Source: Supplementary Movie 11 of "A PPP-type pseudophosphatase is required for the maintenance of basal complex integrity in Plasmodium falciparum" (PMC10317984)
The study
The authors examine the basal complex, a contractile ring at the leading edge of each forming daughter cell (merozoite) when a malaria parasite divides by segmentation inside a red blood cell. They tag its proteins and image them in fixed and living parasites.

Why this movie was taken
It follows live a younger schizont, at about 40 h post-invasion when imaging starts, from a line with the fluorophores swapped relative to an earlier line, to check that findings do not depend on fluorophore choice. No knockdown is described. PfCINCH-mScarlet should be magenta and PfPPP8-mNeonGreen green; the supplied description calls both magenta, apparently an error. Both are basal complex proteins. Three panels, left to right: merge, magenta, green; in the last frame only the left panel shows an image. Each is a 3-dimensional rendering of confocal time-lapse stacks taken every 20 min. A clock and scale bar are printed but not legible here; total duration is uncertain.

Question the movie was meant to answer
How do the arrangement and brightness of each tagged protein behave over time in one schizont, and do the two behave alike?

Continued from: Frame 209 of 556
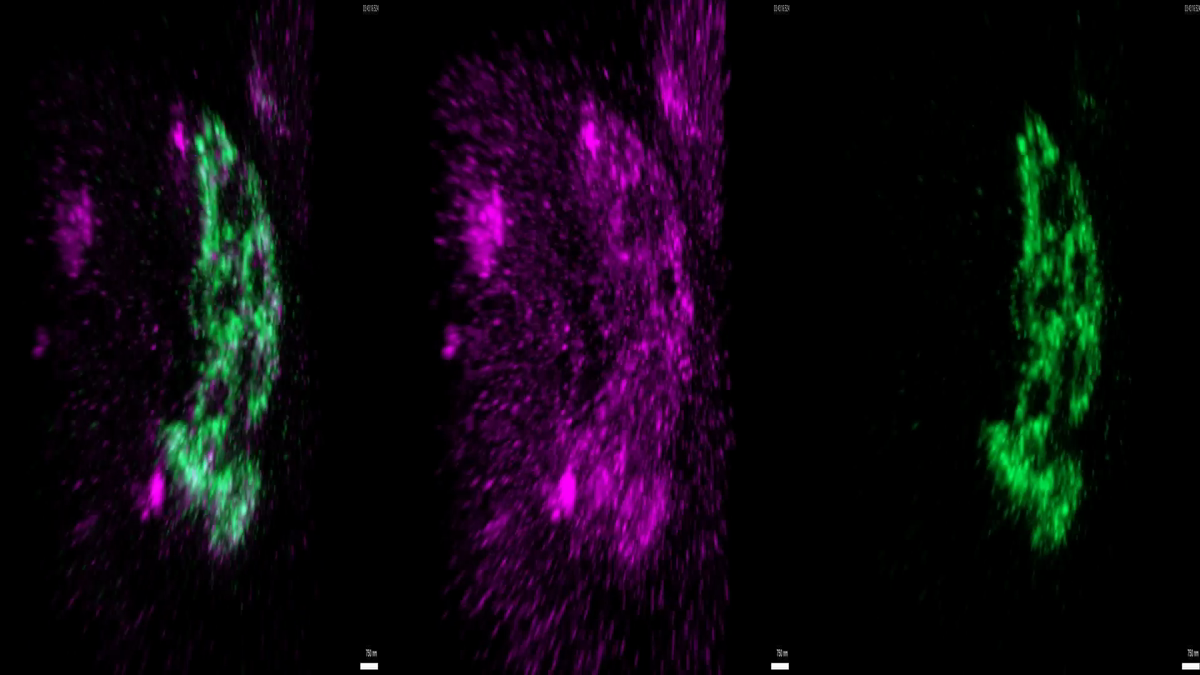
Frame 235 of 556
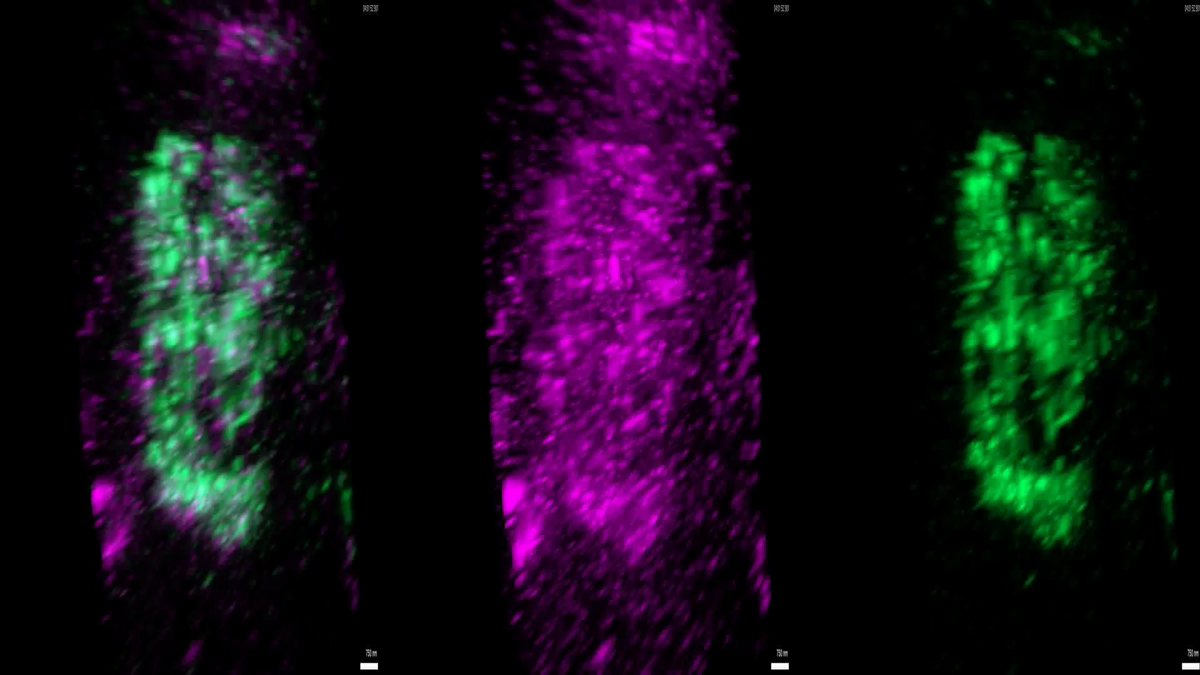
The basal complexes stay grouped in one curved layer through what is probably a new 20-min time point. In that abrupt step, PfPPP8 keeps about the same brightness, but some loops shift and the lower cluster closes into a compact U. This could be ring rearrangement or a small tilt, and neither contraction nor loss is clear. The later broadening is smooth and is the layer turning toward the viewer, with dark slits blurring as rings overlap and smear along the optical axis.

Before the step, a thin, faint PfPPP8 loop separates from the layer's inner side, then is no longer distinct. It may be a ring with less PfPPP8, or one dimmed by depth, so the bright layer may not include every daughter.

The compact PfCINCH-channel spots relocate in the step far more than the rings do. They are therefore unlikely to be fixed to the rings, and mobile haemozoin or a neighbouring object fits better. Diffuse PfCINCH broadens with PfPPP8 as the layer turns, supporting shared location, but its rings remain unresolved.

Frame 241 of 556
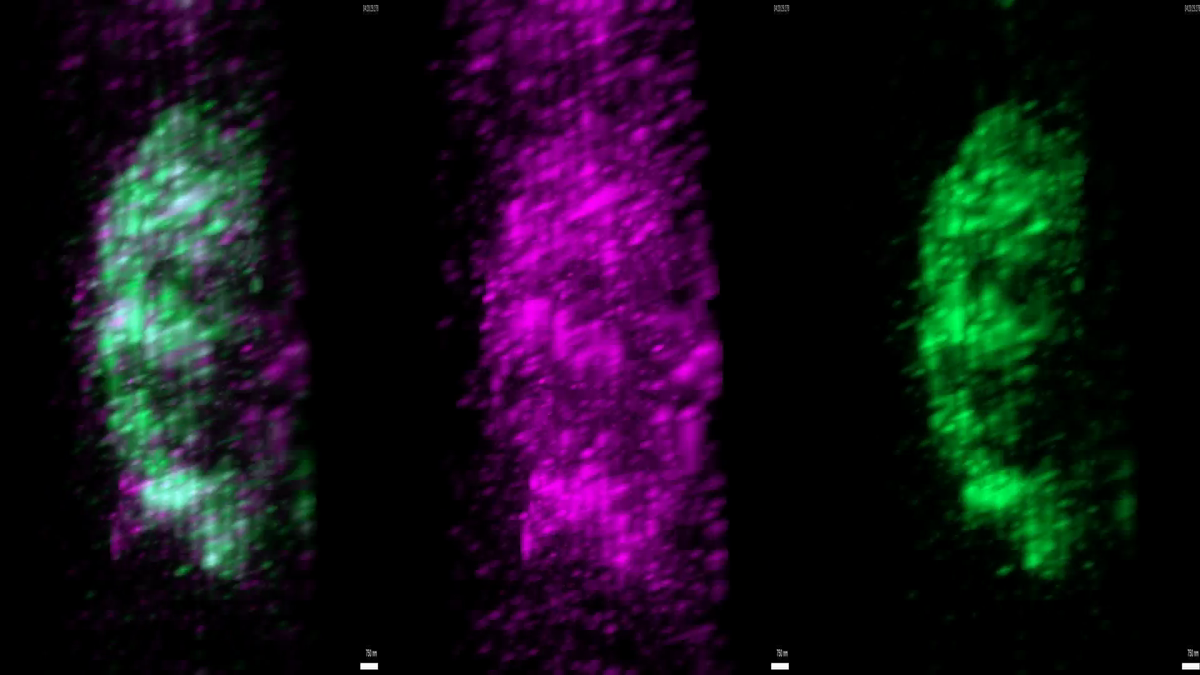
The basal complexes rearrange as a group in one abrupt step, probably a new 20-min time point, after a stretch in which only the viewing angle changed. In that step PfPPP8 stays about as bright overall, but the upper part of the layer becomes a more even mass, and the lower U becomes a compact bright knot with a tail. Rings moving relative to one another could do this, as could the schizont tilting within the red blood cell. Because single loops cannot be followed across the step, the knot is not evidence of contraction.

PfCINCH is now patchier, and its enriched areas coincide with PfPPP8 along the outer limb, in the upper mass and in the lower knot. A dark gap in mid-layer also appears in both, so the two proteins seem to have rearranged together.

The intense PfCINCH-channel patch beside the lower cluster largely disappears, while another shows on the opposite side with little PfPPP8. This again suggests material not fixed to the rings, possibly haemozoin.

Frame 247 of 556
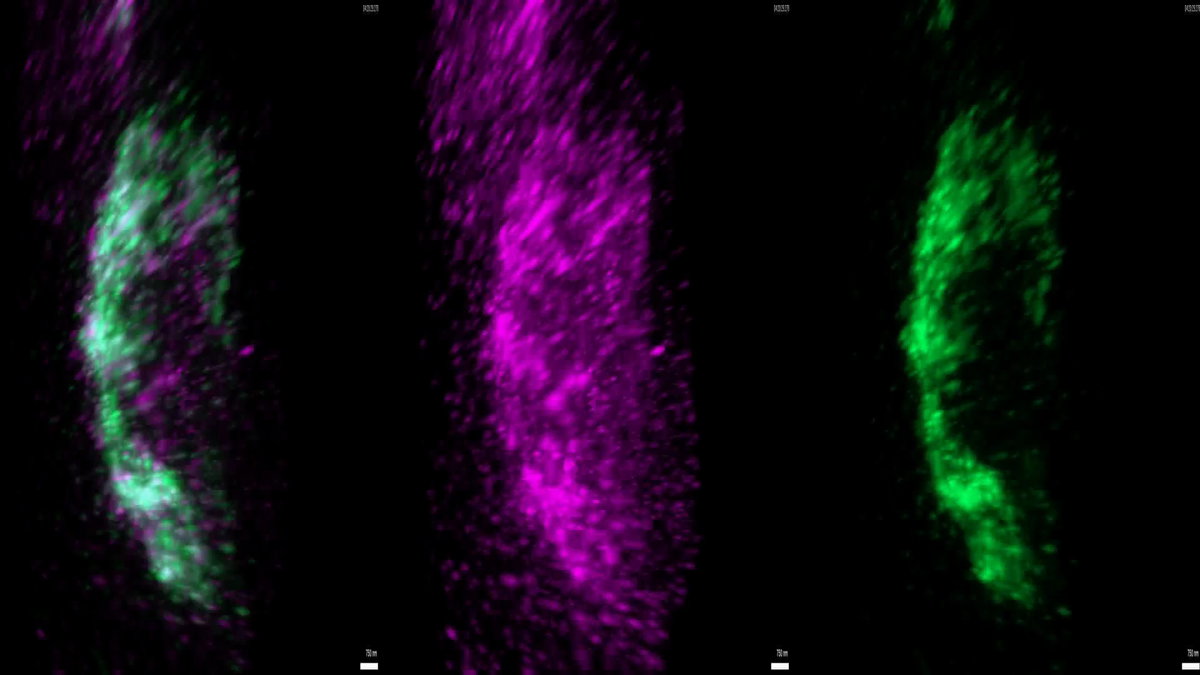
The basal complexes probably did not change here; the same rings are seen as the view turns smoothly, bringing much of their layer edge-on. The middle of the PfPPP8 layer thins to a narrow limb without a clear change in brightness, so the thinning is not contraction. The lower knot broadens and turns granular rather than staying one compact body, which fits several overlapping rings better than a single constricted one.

The turn refines my one-sided picture: at the upper end PfPPP8 curves round a dark interior into a fainter opposite strand, so the layer is more like a partial cup. That strand lies close to the imaging boundary, so more rings could be missed beyond it.

PfCINCH also concentrates along the limb, at its mid-length bulge and near the knot, supporting shared basal complexes. The intense PfCINCH-channel patch opposite the layer slides into the interior without matching PfPPP8, so it probably lies at a different depth; haemozoin remains possible.

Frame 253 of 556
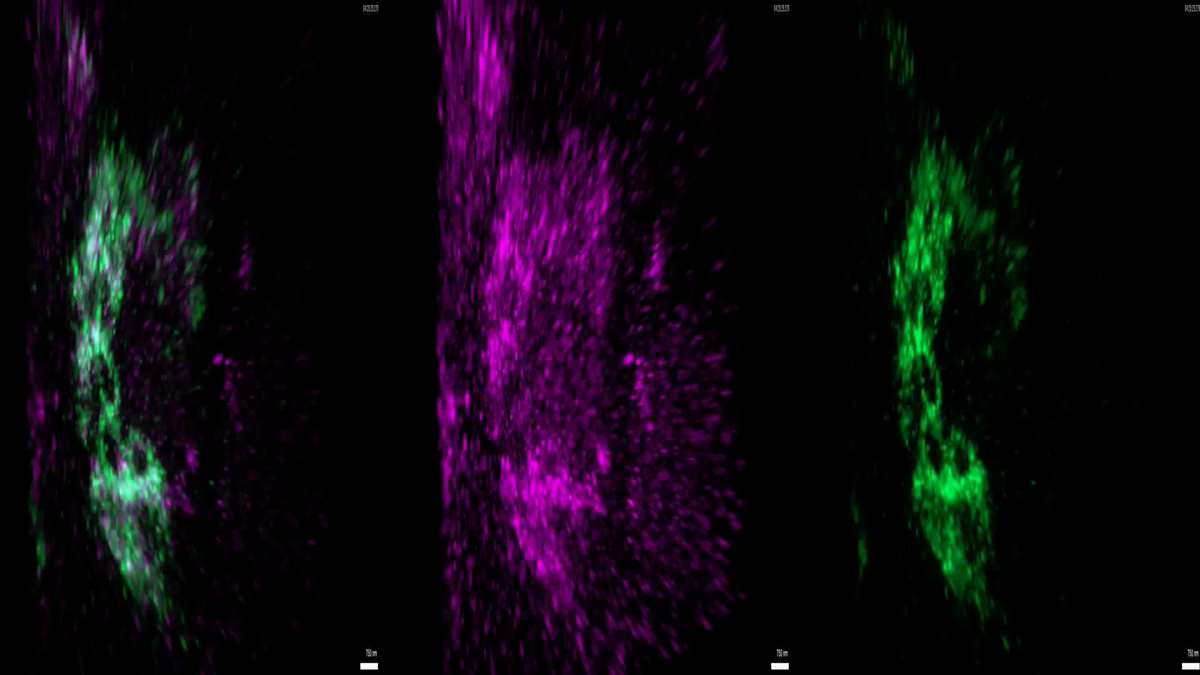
The basal complexes probably did not change here; the same rings are turning smoothly toward a more open view. The PfPPP8 limb resolves from a solid line into a chain of small loops with dark centres, and at least two more open at the top of the lower knot. The knot is thus partly a cluster of open rings overlapping along their edges, which directly supports the earlier doubt about contraction. Neighbouring daughters still appear to carry separate, unclosed rings.

PfCINCH stays enriched in the upper limb and lower cluster, but it barely rises above speckle along the middle chain. With this noise, that does not show that it is missing from those rings.

The intense PfCINCH-channel patch crosses the limb and appears to re-emerge on its outer side without PfPPP8 following, confirming a different depth. A thin PfPPP8 strand also separates beyond the lower limb, with little PfCINCH; it may be outlying rings at another depth or a neighbouring object.

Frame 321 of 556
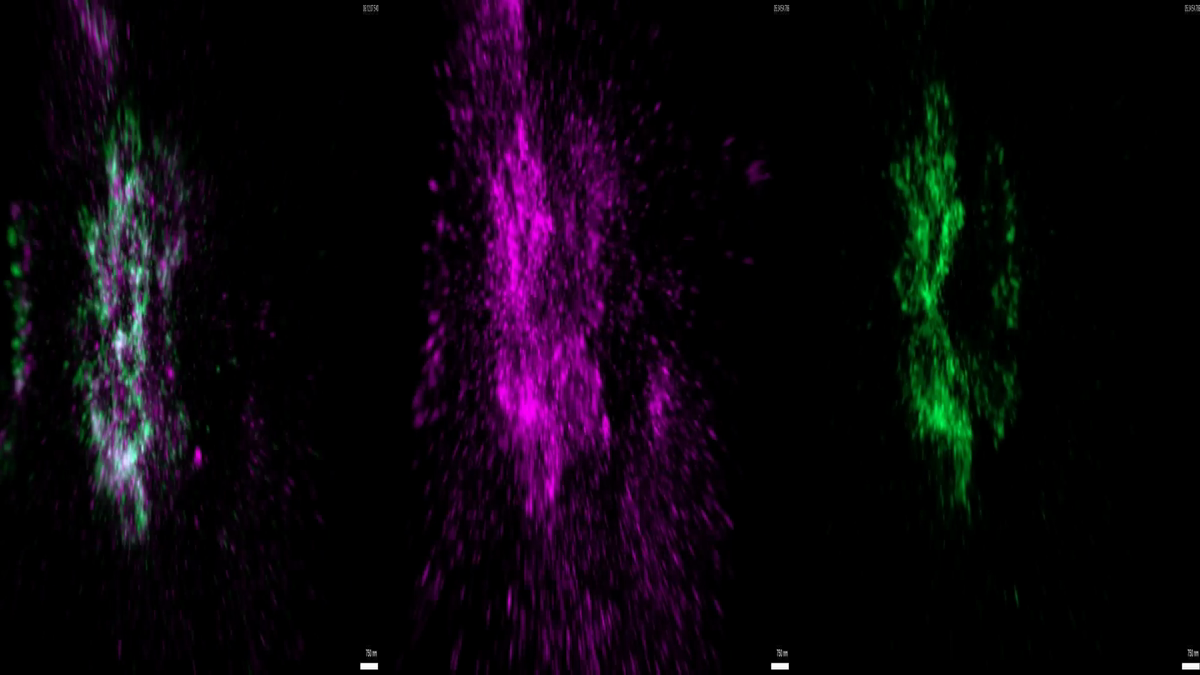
The basal complexes now look more clearly arranged around the schizont's edge. Opposite the bright layer, the faint PfPPP8 strand first shows as a separate line and then sharpens into a curved, patchy row enclosing a dark interior. This strengthens the partial-cup picture, probably of daughters on both sides of the remaining cytoplasm. Changes in outline through the middle of the interval suggest new time points as well as turning, so the row could be older rings coming into view or more PfPPP8 gathering there. The bright limb keeps narrow loops and dark slits, and neither contraction nor loss is clear.

PfCINCH is also weakly raised along that far row, with a dimmer gap between the sides, so earlier failure to detect it there was probably noise. By the end the merged panel no longer matches the single-channel panels, probably showing another time point, so I rely on the latter.

The compact PfCINCH-channel spot stays near the cup's open side without PfPPP8, fitting haemozoin in the food vacuole, though this is unproven.

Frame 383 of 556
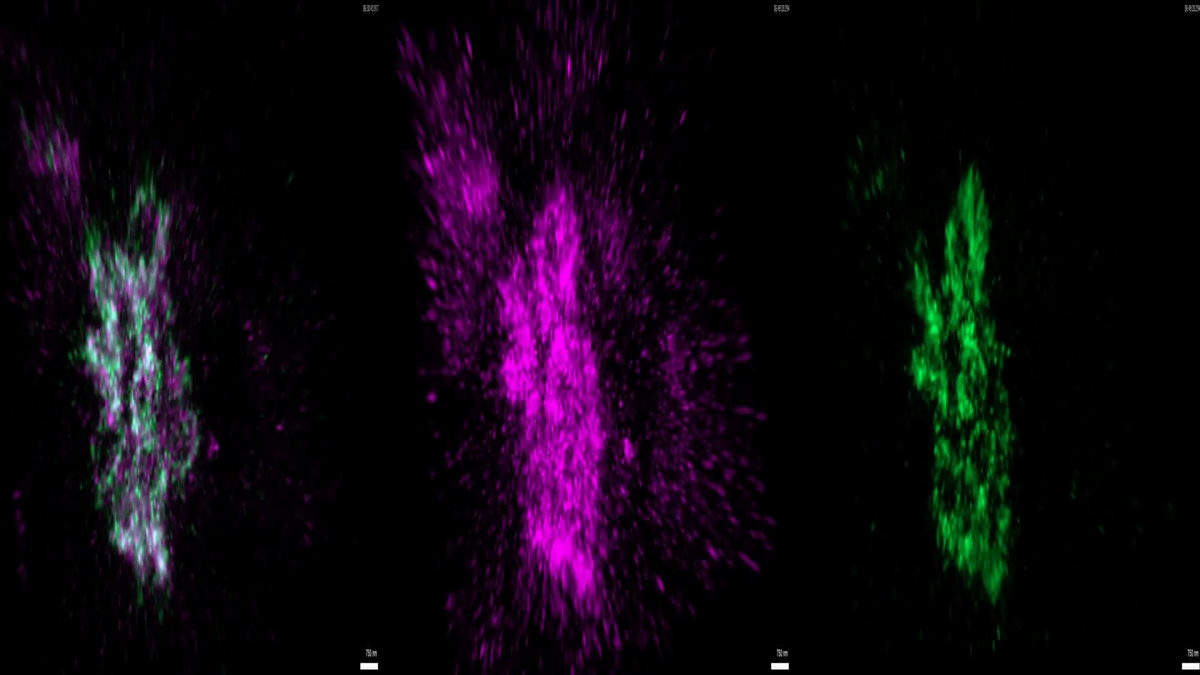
PfCINCH now stands out as rings that match PfPPP8. After an early turn, the view changes little, so the later jumps are new time points, ending at 6 h 49 min on the movie's clock. Across them PfPPP8 shifts from a network with a separate upper side strand to a denser body with two close-set upper limbs, packed with small open rings, several of them about 1 µm across. PfCINCH shows the same limbs, part of the dark cleft between them and dark centres at several of the same rings, so the two proteins share rings and not only the wider layer. In other work this line's PfCINCH rings reach about 1 µm at their widest (PMC11175456), so these daughters are probably near full expansion.

PfCINCH within the PfPPP8 structure becomes roughly a third brighter above its background over the interval, while peak PfPPP8 brightness stays level and the surrounding speckle does not rise. More PfCINCH on the rings therefore fits better than display scaling or overlap alone. The far strand may have shifted or merged in projection rather than been lost.

A beaded row well outside the group appears in both channels, then disappears. Sharing both proteins makes basal complex plausible, perhaps in a neighbouring schizont; movement out of the imaged volume could explain its loss.

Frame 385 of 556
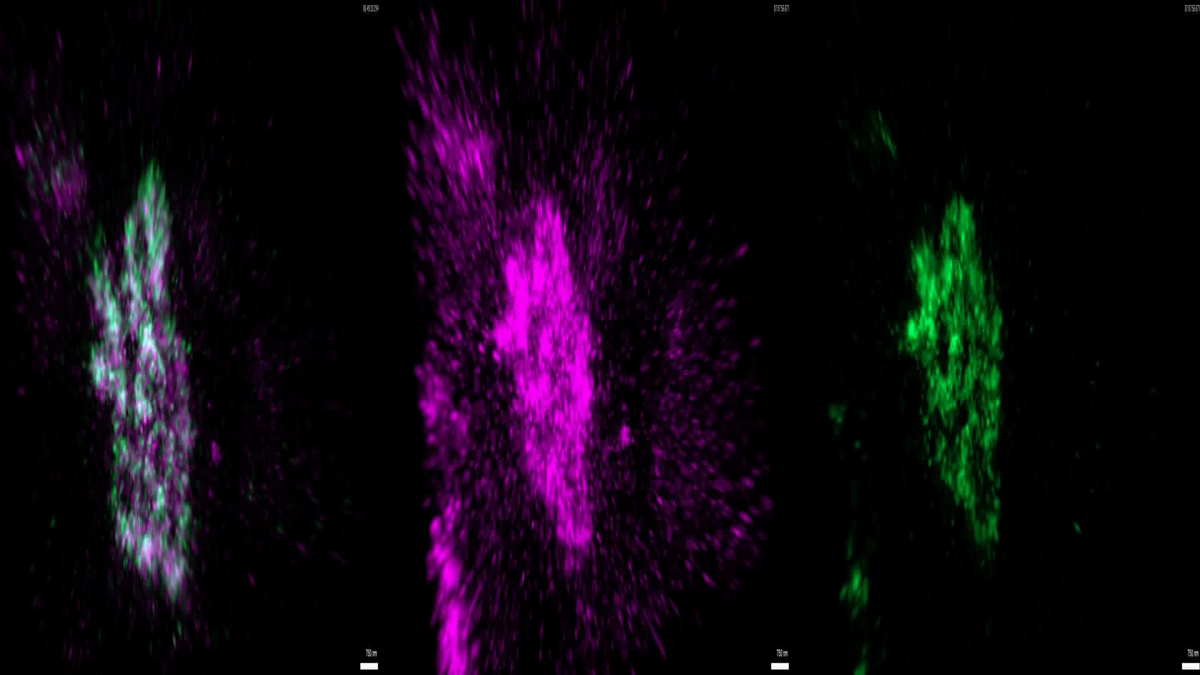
The basal complexes rearrange together in one abrupt step, probably a new 20-min time point, then hold still. PfPPP8 and PfCINCH both shorten into a more compact layer: the upper limbs draw closer and the blunt lower end becomes a taper. The compact PfCINCH-channel spot barely moves, so a changed viewing angle is unlikely. Daughters packing closer, the ring layer tilting or some rings leaving the stack could each explain this. Small PfPPP8 gaps persist and brightness does not clearly change, so individual rings cannot be said to contract. The shared new outline still supports the two proteins moving as one structure.

The merged panel now resembles the earlier single-channel view, so it probably lags by one time point, and its longer layer is not a disagreement between the proteins.

A beaded row reappears well outside the group, intense in PfCINCH and patchy in PfPPP8. Its return fits a neighbouring schizont shifting in and out of the volume better than ring loss and reassembly, though autofluorescence is not excluded.

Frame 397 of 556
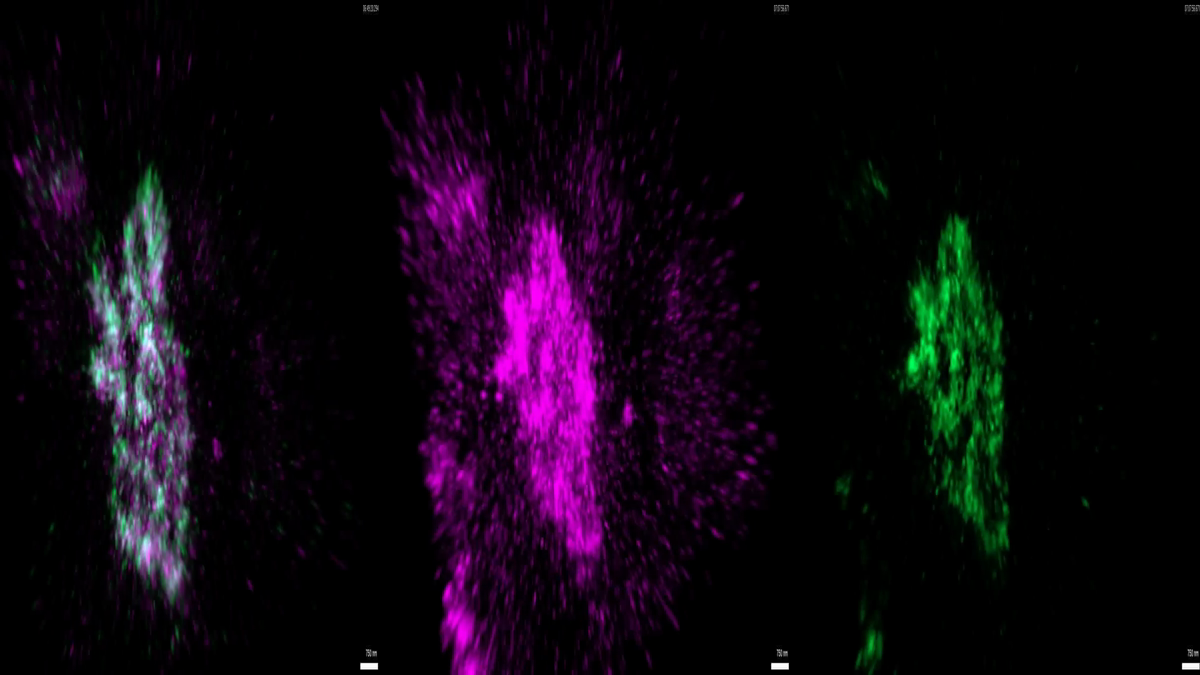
The basal complexes probably did not change here. PfPPP8 and PfCINCH hold the same layer almost still at first, then it shortens slightly and smoothly while the surrounding speckle tilts around it. That fits a small change of view within one time point, so the shortening is not contraction. Small PfPPP8 gaps persist, PfCINCH keeps the same outline, and neither marker clearly brightens or fades.

The tilt helps sort the outlying signals by depth. The beaded row and two fainter patches above it move the same way, farther than the layer, while the compact PfCINCH-channel spot moves slightly the opposite way. The spot therefore probably lies at a different depth from them, still without matching PfPPP8, which fits haemozoin but does not prove it. The row and patches each carry some of both markers, so together they could be the basal complexes of one neighbouring schizont, although outlying rings of this schizont are not excluded.

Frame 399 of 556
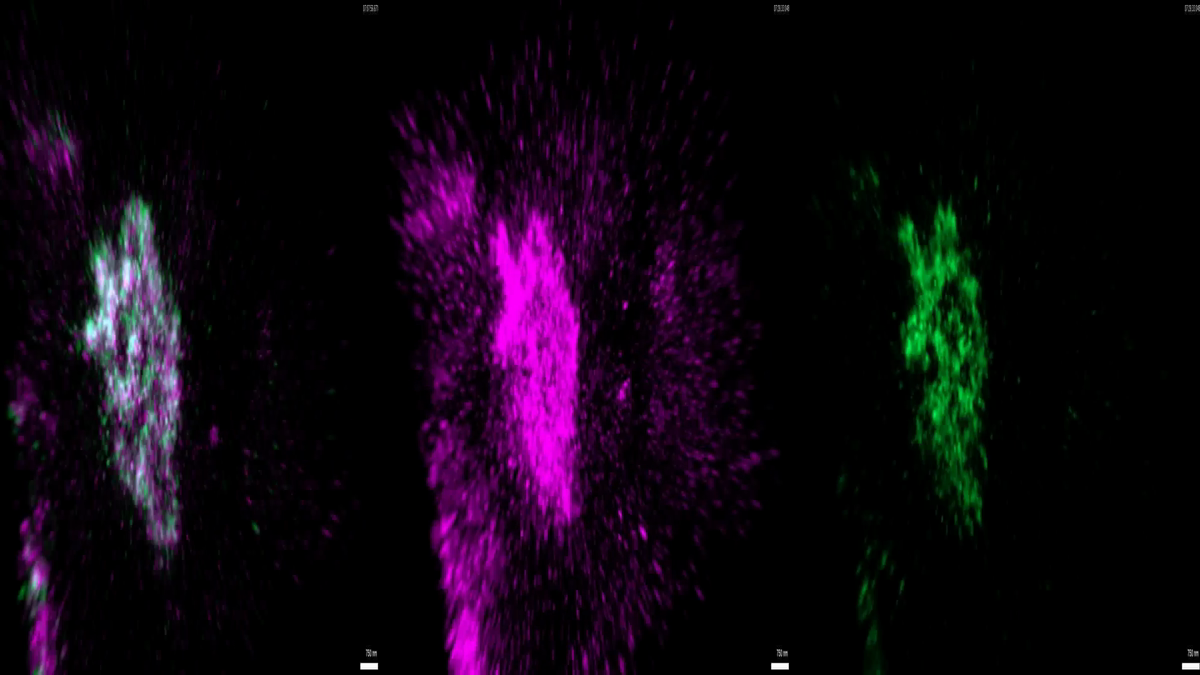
The basal complexes draw closer together again in one abrupt step, a new time point at 7 h 26 min on the movie's clock, after holding still. In both PfPPP8 and PfCINCH, the side limb now rises nearly level with the main upper limb, making a cleft between them, while the layer covers about a tenth less area. The compact PfCINCH-channel spot shifts only a little, so a large change of view is unlikely. Daughters packing closer or the schizont tilting could explain the new shape; individual rings cannot be followed, so contraction is unproven.

PfCINCH looks more solid, with its gaps partly filled, but its total over the layer is unchanged, so it is probably the same protein packed into less space rather than new recruitment; some display saturation limits this. PfPPP8 keeps small gaps and does not concentrate in the same way: its total falls by about a tenth. The merged panel takes on the outline the single channels just had, so it lags by one time point.

The outlying beaded row's PfPPP8 becomes fainter and more scattered while its PfCINCH signal stays intense, so their match there is less secure.

